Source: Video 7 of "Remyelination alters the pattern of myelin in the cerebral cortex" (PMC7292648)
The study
The authors use repeated in vivo two-photon imaging through a cranial window over the somatosensory cortex of adult mice. They follow oligodendrocytes and individual myelin sheaths before, during and after feeding with cuprizone, a copper chelator that kills oligodendrocytes.

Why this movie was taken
It follows one set of individual sheaths in a single cuprizone-treated Mobp-EGFP mouse (3 weeks of cuprizone diet, then normal diet for recovery). White is EGFP, expressed in oligodendrocytes and visible in their cell bodies, processes and myelin sheaths. Blue is pseudocolour added by the authors to mark 64 traced sheaths, overlaid on the EGFP images at every time-point. The same 100 x 100 x 100 µm volume from the top 100 µm of cortex is shown at baseline, 3 days of recovery and 5 weeks of recovery, one after another. Within each time-point the frames step down from the pial surface in 1 µm steps, so the printed µm value is depth, not time. Text cards, such as the opening one, introduce sections. Scale bar 15 µm.

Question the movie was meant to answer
How does the EGFP signal at the positions of the blue-marked sheaths compare between the three time-points?

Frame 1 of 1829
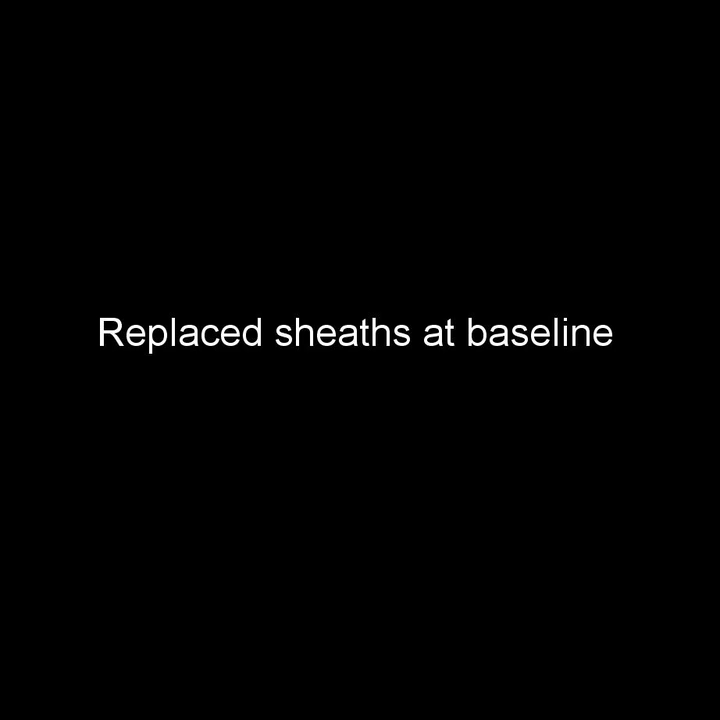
In the upper layers of adult mouse somatosensory cortex, each oligodendrocyte extends processes that wrap many axons in compact myelin internodes. This speeds conduction and gives the axons metabolic support. Work elsewhere shows that myelination here is sparse and often discontinuous, so each axon carries its own pattern of covered and bare stretches, and that pattern is usually stable for weeks. The Mobp promoter is active in mature oligodendrocytes, so EGFP reports their cell bodies, processes and sheaths. The axons are unlabelled, and lost EGFP means lost oligodendrocyte membrane, not necessarily a lost axon.

Cuprizone kills mature oligodendrocytes, but their precursors largely survive and can differentiate into new ones. The experiment asks whether new cells put myelin back where the old sheaths lay, which would restore the original pattern, or place it elsewhere. The traced overlay marks the same 64 positions at every time-point, so only the underlying EGFP can show whether a sheath is present.

No tissue is visible yet. The card announces the state before cuprizone, when the oligodendrocytes should be intact, and its word "replaced" tells us the authors chose these sheaths by their later fate. They therefore cannot show what fraction of all sheaths is restored.

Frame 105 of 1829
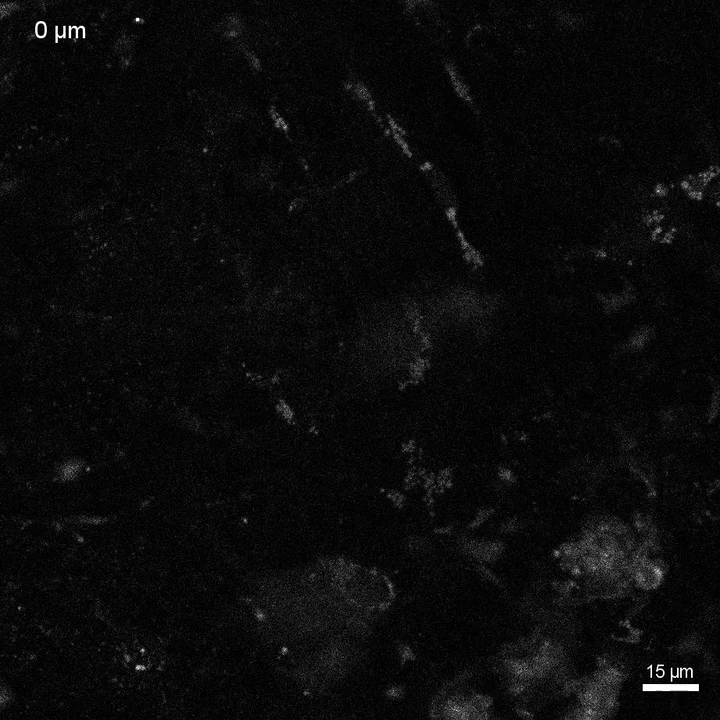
The baseline volume opens at the pial surface, where the tissue is covering membrane rather than myelinated neuropil. Oligodendrocytes and the axons they wrap lie below, in layer 1 and deeper, so it makes sense that no smooth, thin internodes and no traced sheaths appear at 0 µm.

What glows faintly here is grainy and patchy: strings of granules in elongated profiles, irregular clusters, and broad, rounded hazy bodies, one with a brighter rim. These are probably meningeal cells, such as fibroblasts and macrophages, some perhaps lying along surface vessels. Their granules look like autofluorescent lysosomal material, but no marker here identifies them. Oligodendrocytes would instead show a compact soma with fine processes leading to straight, even tubes.

The lack of sheaths therefore reflects anatomy, not demyelination, since this is before cuprizone. Comparisons between time-points will have to be made at matching depths within the cortex.

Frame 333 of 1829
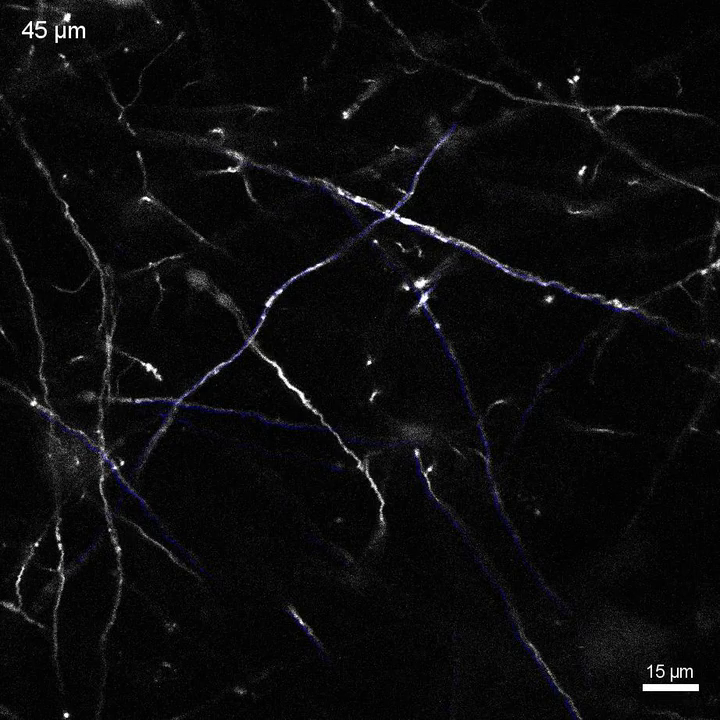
The baseline tissue has moved from covering membrane into layer 1, where intact oligodendrocytes supply a sparse mesh of myelin. This is a descent through depth, so sheaths that appear and vanish are crossing the focal plane, not growing or retracting.

The first fine EGFP-positive processes and traced sheaths lie within about 15 µm of the surface, on one side only. By 22–30 µm two somata come into focus. One sends thin processes radially, as a myelinating oligodendrocyte does. The other has much thicker, brighter branches, perhaps wrapping larger axons or holding more cytoplasmic EGFP.

At 45 µm both somata are out of focus and long internodes cross at many angles, suggesting that axons here run in several directions. Many traced sheaths carry clear EGFP, though some are faint where they probably leave the plane. Bright swellings along them are probably cytoplasm-rich pockets. Many equally bright sheaths are untraced, so the 64 are only a subset of the myelin here.

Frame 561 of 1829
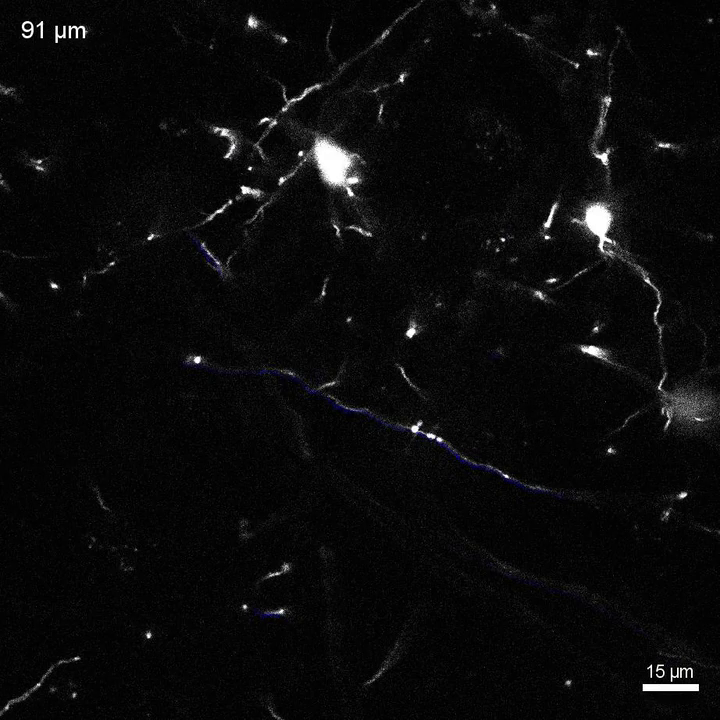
Before cuprizone, this tissue holds several intact oligodendrocytes that together supply overlapping sets of internodes. Five bright somata come into focus between about 52 and 91 µm, at staggered depths, most with thin processes radiating toward nearby sheaths. By the scale bar the nearest neighbours lie roughly 50-80 µm apart, and each cell's processes reach into the next cell's surroundings, so a traced sheath cannot be assigned to a cell just because it lies nearby.

Traced sheaths remain plentiful from 45 to about 85 µm, where most follow continuous EGFP; small offsets are probably imperfect overlay alignment. Around 76–83 µm several sheaths run nearly parallel, suggesting axons that travel together, whereas higher up they crossed at many angles.

By 91 µm long in-plane internodes are few, though somata remain bright, so lost signal at depth is not the whole explanation. Axons probably run more steeply here, leaving dots and short segments. The beads on one long traced sheath are present at baseline, so beading alone need not mean degeneration.

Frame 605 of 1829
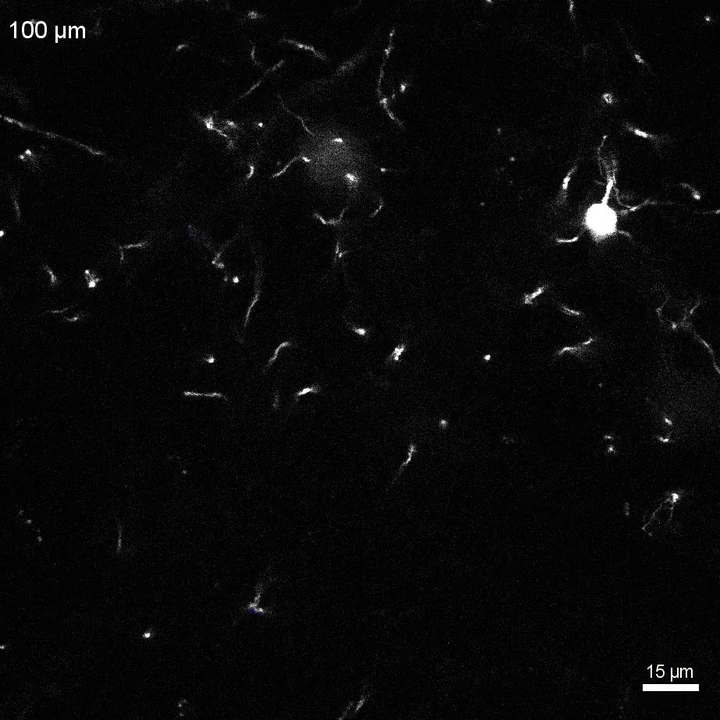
The intact oligodendrocytes still send membrane deeper at the bottom of the baseline volume, so their territories extend past the traced region. One soma stays sharp down to 100 µm while different processes leave it at different depths. Its neighbour blurs out, but a fine forked process below it comes into view around 96–98 µm and ends at a bright spot, probably where it meets a sheath or turns out of the plane.

The long beaded internode is gone by 98 µm, having lain nearly flat just above. Several of the remaining short segments and dots instead persist over several micrometres while shifting slightly sideways. This supports the idea that many processes or sheaths here run steeply.

Only traces of the marked sheaths remain, one still beside clear EGFP. Nearly all 64 therefore lie shallower, and the comparison with recovery should rest on those depths, not on this sparse bottom plane.

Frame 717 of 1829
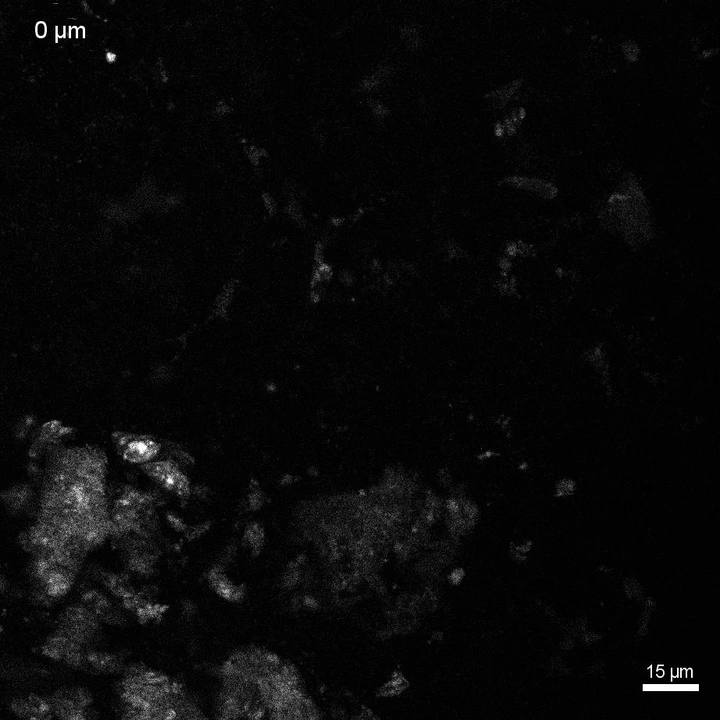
Between these two volumes the mouse has gone through three weeks of cuprizone and three days back on normal diet, a point the card calls peak demyelination. Loss peaking after the toxin is withdrawn fits other work, in which injured oligodendrocytes die slowly and their sheaths outlast the first insult. Precursors may already be differentiating, but this frame cannot show that. "Replaced" on the card refers to what these sheaths become later, not to their state now.

The view has returned to 0 µm, so the soma and processes seen at the bottom of the baseline volume are absent because of depth, not yet because of cell death. As at baseline, the covering membrane holds granular, hazy bodies, an elongated granular profile and one compact, bright-rimmed cell, with no internodes or traced sheaths. These are probably meningeal cells with autofluorescent granules; nothing here shows whether they have taken up myelin debris. The test of sheath loss begins below, in layer 1.

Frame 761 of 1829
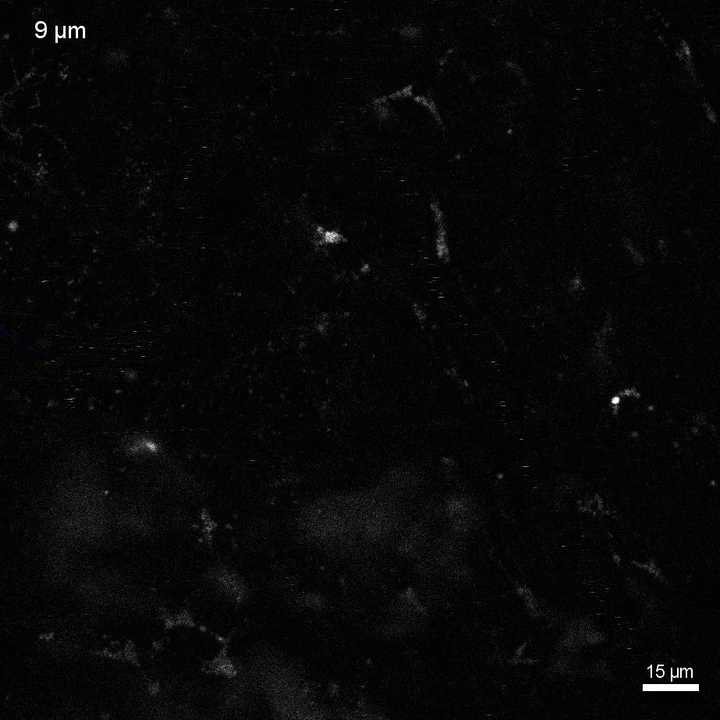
The plane leaves the covering membrane and reaches the top of layer 1, so the broad hazy bodies and the compact bright cell fade by 9 µm because they lie above it, not because they have changed.

Between about 6 and 9 µm, smaller granular profiles take their place: an elongated rod, a bent strand and a beaded arc around a dark gap. The arc suggests cells hugging a small vessel, so these are probably perivascular or pial cells with autofluorescent lysosomes. Microglia holding myelin debris could look similar, and no marker separates them. The short horizontal flecks look like scan noise, not sheath fragments.

Fine, curling processes appear at one edge by 9 µm, thin enough to be oligodendrocyte membrane, though their source is not visible. Nearby, the first traced position enters very faintly with no clear EGFP beneath it. At this grazing depth, that is not yet evidence of sheath loss.

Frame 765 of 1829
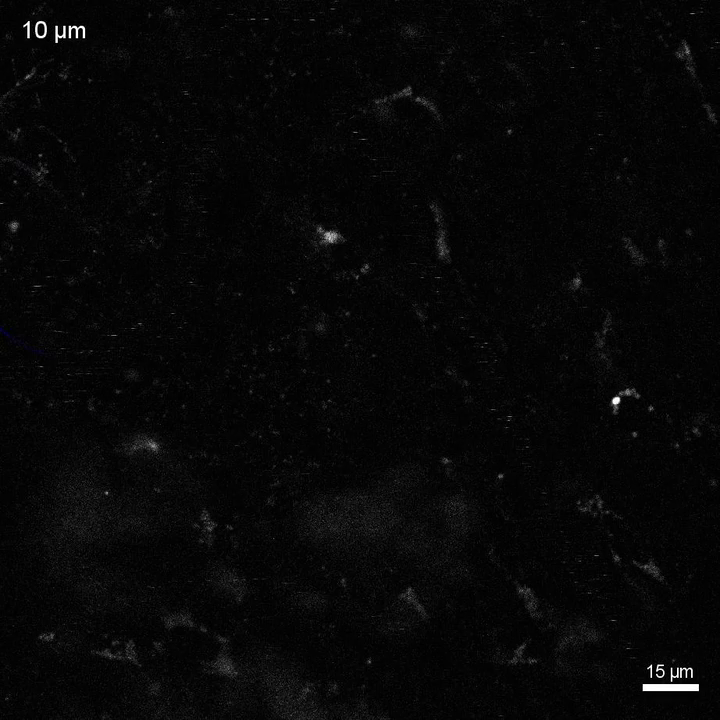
The system itself does not visibly change over this 1 µm step. The plane is entering the edge of the territory where, at baseline, the shallowest myelin lay, again on the same side.

The first traced position is now a definite curved line, still with no distinct EGFP beneath it, which begins to suggest that sheath has been lost. A second trace enters faintly among the fine processes nearby, where granular, broken EGFP is present. That could be a surviving sheath just coming into focus, a degenerating remnant, or another cell's process passing close by; deeper planes should separate these.

The rod, the bent strand and the arc around the dark gap keep their form from 9 to 10 µm, so they extend through depth, as expected of perivascular or pial cells. Their survival says nothing about oligodendrocytes.

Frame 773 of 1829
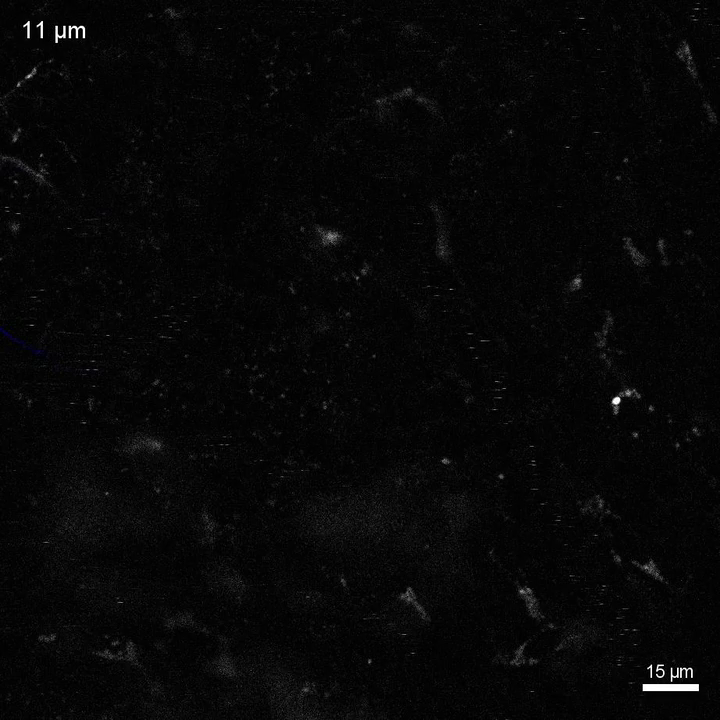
At this depth, one stretch of oligodendrocyte membrane is present while a nearby traced position looks empty, so loss at the top of layer 1 appears patchy. The granular, broken EGFP by the second trace has resolved within 1 µm into a smooth, continuous curved band, better explained by an intact sheath or process coming into focus than by a degenerating remnant. The trace lies along it with a slight offset, so this could be the marked sheath not yet lost, a neighbouring one, or early replacement; one plane cannot tell.

The first trace now extends farther, its new part still faint, and again no matching EGFP line lies beneath it. Because the nearby band is detectable at the same depth, dim imaging alone is a weaker explanation, and sheath loss becomes more likely.

Scattered puncta between them could be myelin debris, but they form no rows along the traces and may equally be autofluorescent granules.

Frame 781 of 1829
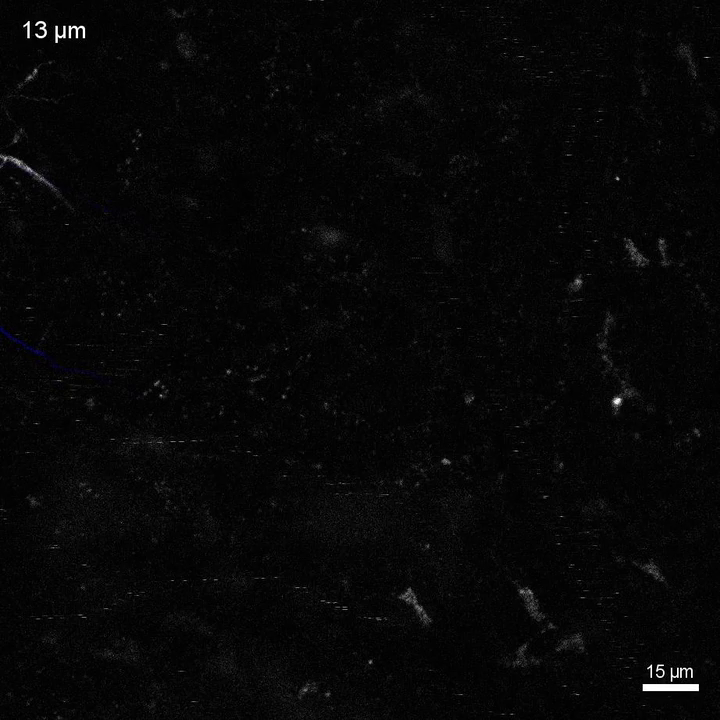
The marked position alongside the smooth band still seems to carry oligodendrocyte membrane, while its neighbour looks bare. From 11 to 13 µm the band brightens and lengthens as more of it comes into focus, and the trace follows its edge closely. That is compatible with the marked sheath surviving here, with a neighbouring sheath, or with early replacement. The trace continues faintly past the band's tapering end, where the sheath may dip deeper or may have lost that stretch.

The first trace lengthens over the same depths, and still no EGFP line lies beneath it. This fits loss, but these planes span only a few micrometres. If the tissue sits a few micrometres deeper or to one side of where it lay at baseline, a surviving sheath could still be missed. A cluster of puncta sits near the trace's far end, possibly myelin debris, but similar granules lie well away from any trace.

The rod and arc fade while other granular profiles persist, as expected for pial or perivascular cells spanning different depths.

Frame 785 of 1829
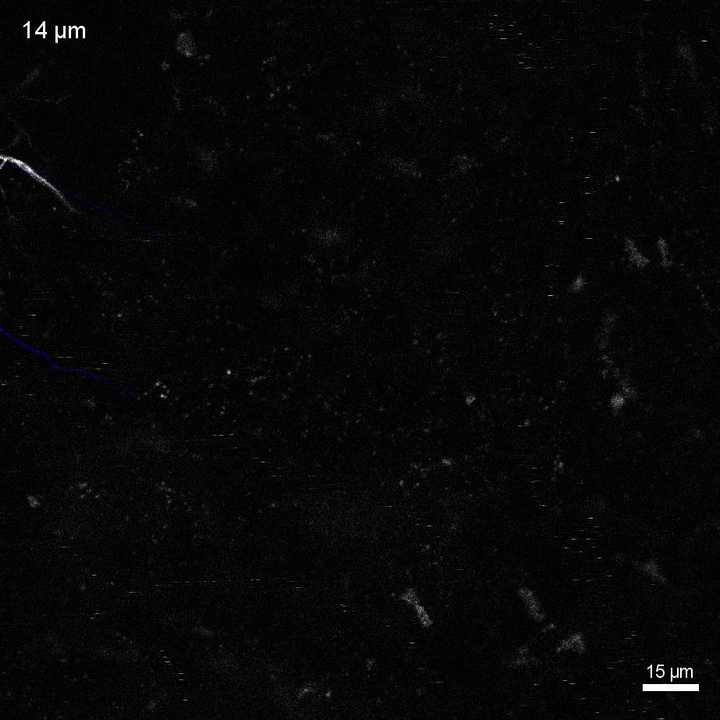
The oligodendrocyte membrane at the upper marked position is more likely a neighbouring sheath than the marked one. At 14 µm the bright band and the trace run together for a short way, then separate: the band bends off and tapers out, while the trace carries on at a shallower angle with no EGFP beneath it. At baseline an untraced sheath diverged from the marked one here at much the same angle, so the band probably occupies that neighbour's position, as a survivor or as early new membrane. A short branch joins the band near the edge of the volume, perhaps an oligodendrocyte process. A simple sideways misalignment would not explain the different angle.

The lower position still has no continuous EGFP, even when brightened, which is consistent with loss. Its trace now ends just short of the punctate cluster. If deeper planes carry it through those puncta, myelin debris becomes more plausible; for now, autofluorescent granules remain equally possible.

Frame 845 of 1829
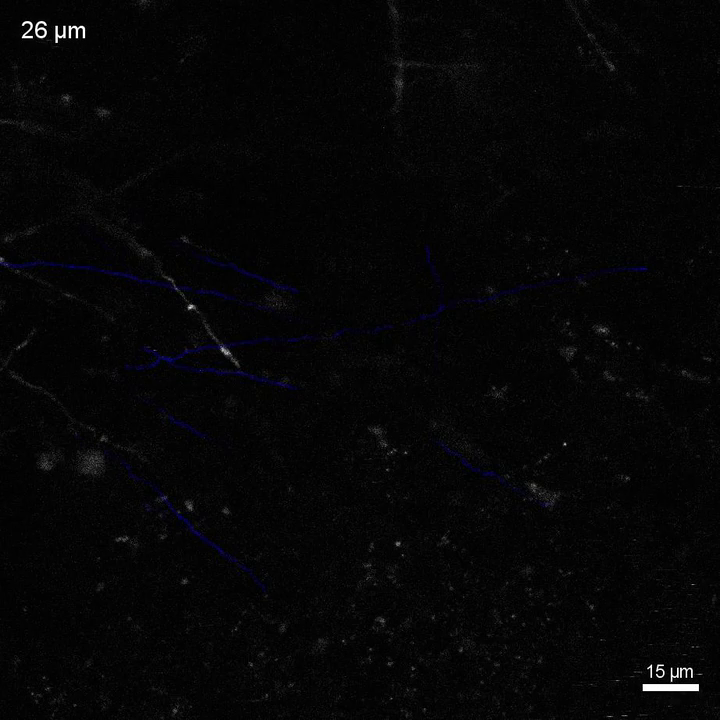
Most marked sheaths in upper layer 1 appear to be gone, while some oligodendrocyte membrane remains. Between 14 and 26 µm, traced positions multiply, including one long trace across much of the field, yet few have continuous EGFP beneath them. Sharp untraced sheaths or processes at the same depths make dim imaging a poor explanation. Tissue at this corner may sit several micrometres from its baseline place, but most traces have no line with matching bends beside them either. A few have faint, beaded strands alongside, probably remnants of their sheaths.

The bright band continues downward away from its trace, and by 26 µm a beaded strand crosses several empty positions. It and other branches converge on a hazy center, perhaps a soma or branch point just below. A T-shaped junction elsewhere suggests a process still attached to its sheath.

The lower trace reaches the punctate cluster's position by 18 µm, but the puncta have largely faded, and no EGFP line lies in the planes below it. Some granules touch other traces, possibly as debris, but many lie far from any, so autofluorescence remains likely.

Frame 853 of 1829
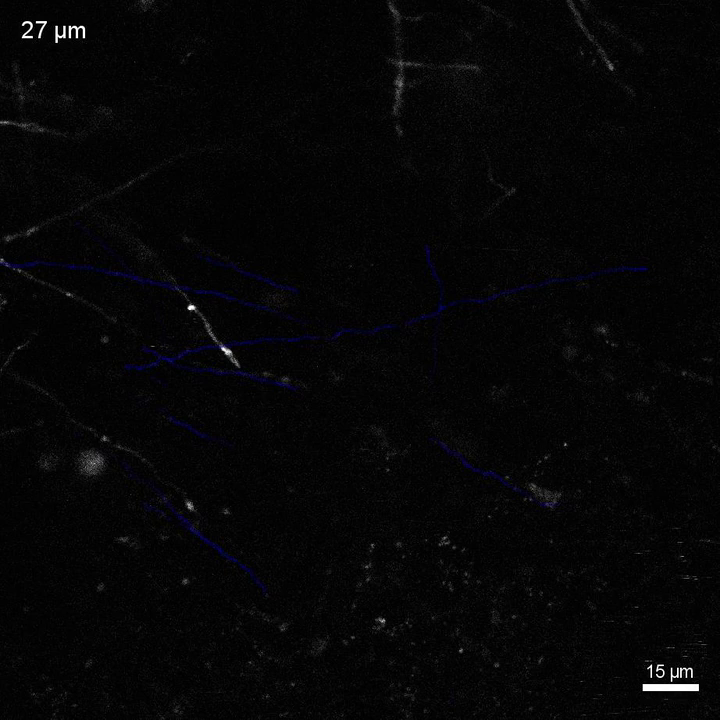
Most marked positions remain bare, while surviving or newly made oligodendrocyte membrane runs between them on other paths. Over this 1 µm step, the long trace and its neighbours still lack continuous EGFP, although sharp untraced strands cross or leave them at an angle. The beaded strand still ends abruptly at the same tip beyond its second swelling; without a time series, this could be a normal sheath end or a retracting one.

The hazy center fades and no soma appears. One branch instead resolves into a smooth strand running past it to the edge, so my suggestion of a soma or branch point just below now looks doubtful; overlapping out-of-focus processes are more likely.

Another strand now extends to a bright swelling, roughly parallel to the lower-left trace but a few micrometres away. It is probably a neighbouring sheath, though a displaced survivor is possible. The blurred round body beside it could be a dying cell or autofluorescent material.

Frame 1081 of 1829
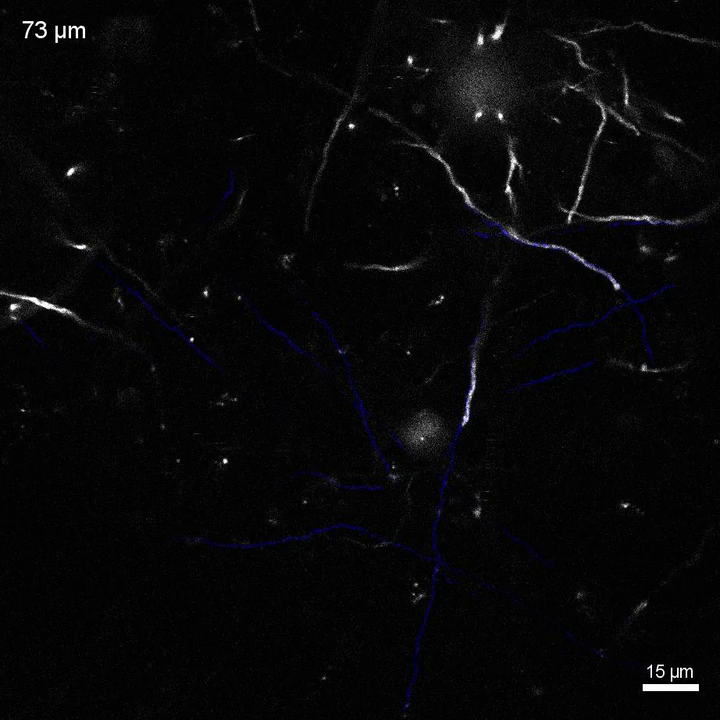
Repair has probably begun while loss is at its peak. A large oligodendrocyte, in focus from about 50 to 65 µm, stands where no soma lay at baseline and sends radial processes to sheaths, so it is probably a new cell rather than a survivor. Its soma looks about 1.6 times as wide as the baseline ones, though saturation may exaggerate this. In other work new cortical oligodendrocytes have enlarged somata that shrink over weeks (PMC8072161). Several nearby traces carry smooth EGFP, including a thick tube with brighter edges at 50 µm, so it is probably already rewrapping old positions. Most traces farther away are bare.

Older cells are dying or badly injured. The blurred round body noted at 27 µm sharpens at 34 µm into a sphere with no obvious processes, within several micrometres of a baseline soma and about 0.7 times its width, which fits a condensed remnant. A similar shrunken body at 58–65 µm occupies another baseline soma's place and retains a beaded process; a faint EGFP line still follows a long trace nearby. The thick-branched baseline cell near 30 µm has left no soma.

At 73 µm, EGFP along two traces stops at blunt tips while the traces continue bare. These are probably new sheaths that are still growing or shorter than the originals; survivors that shortened are less likely.

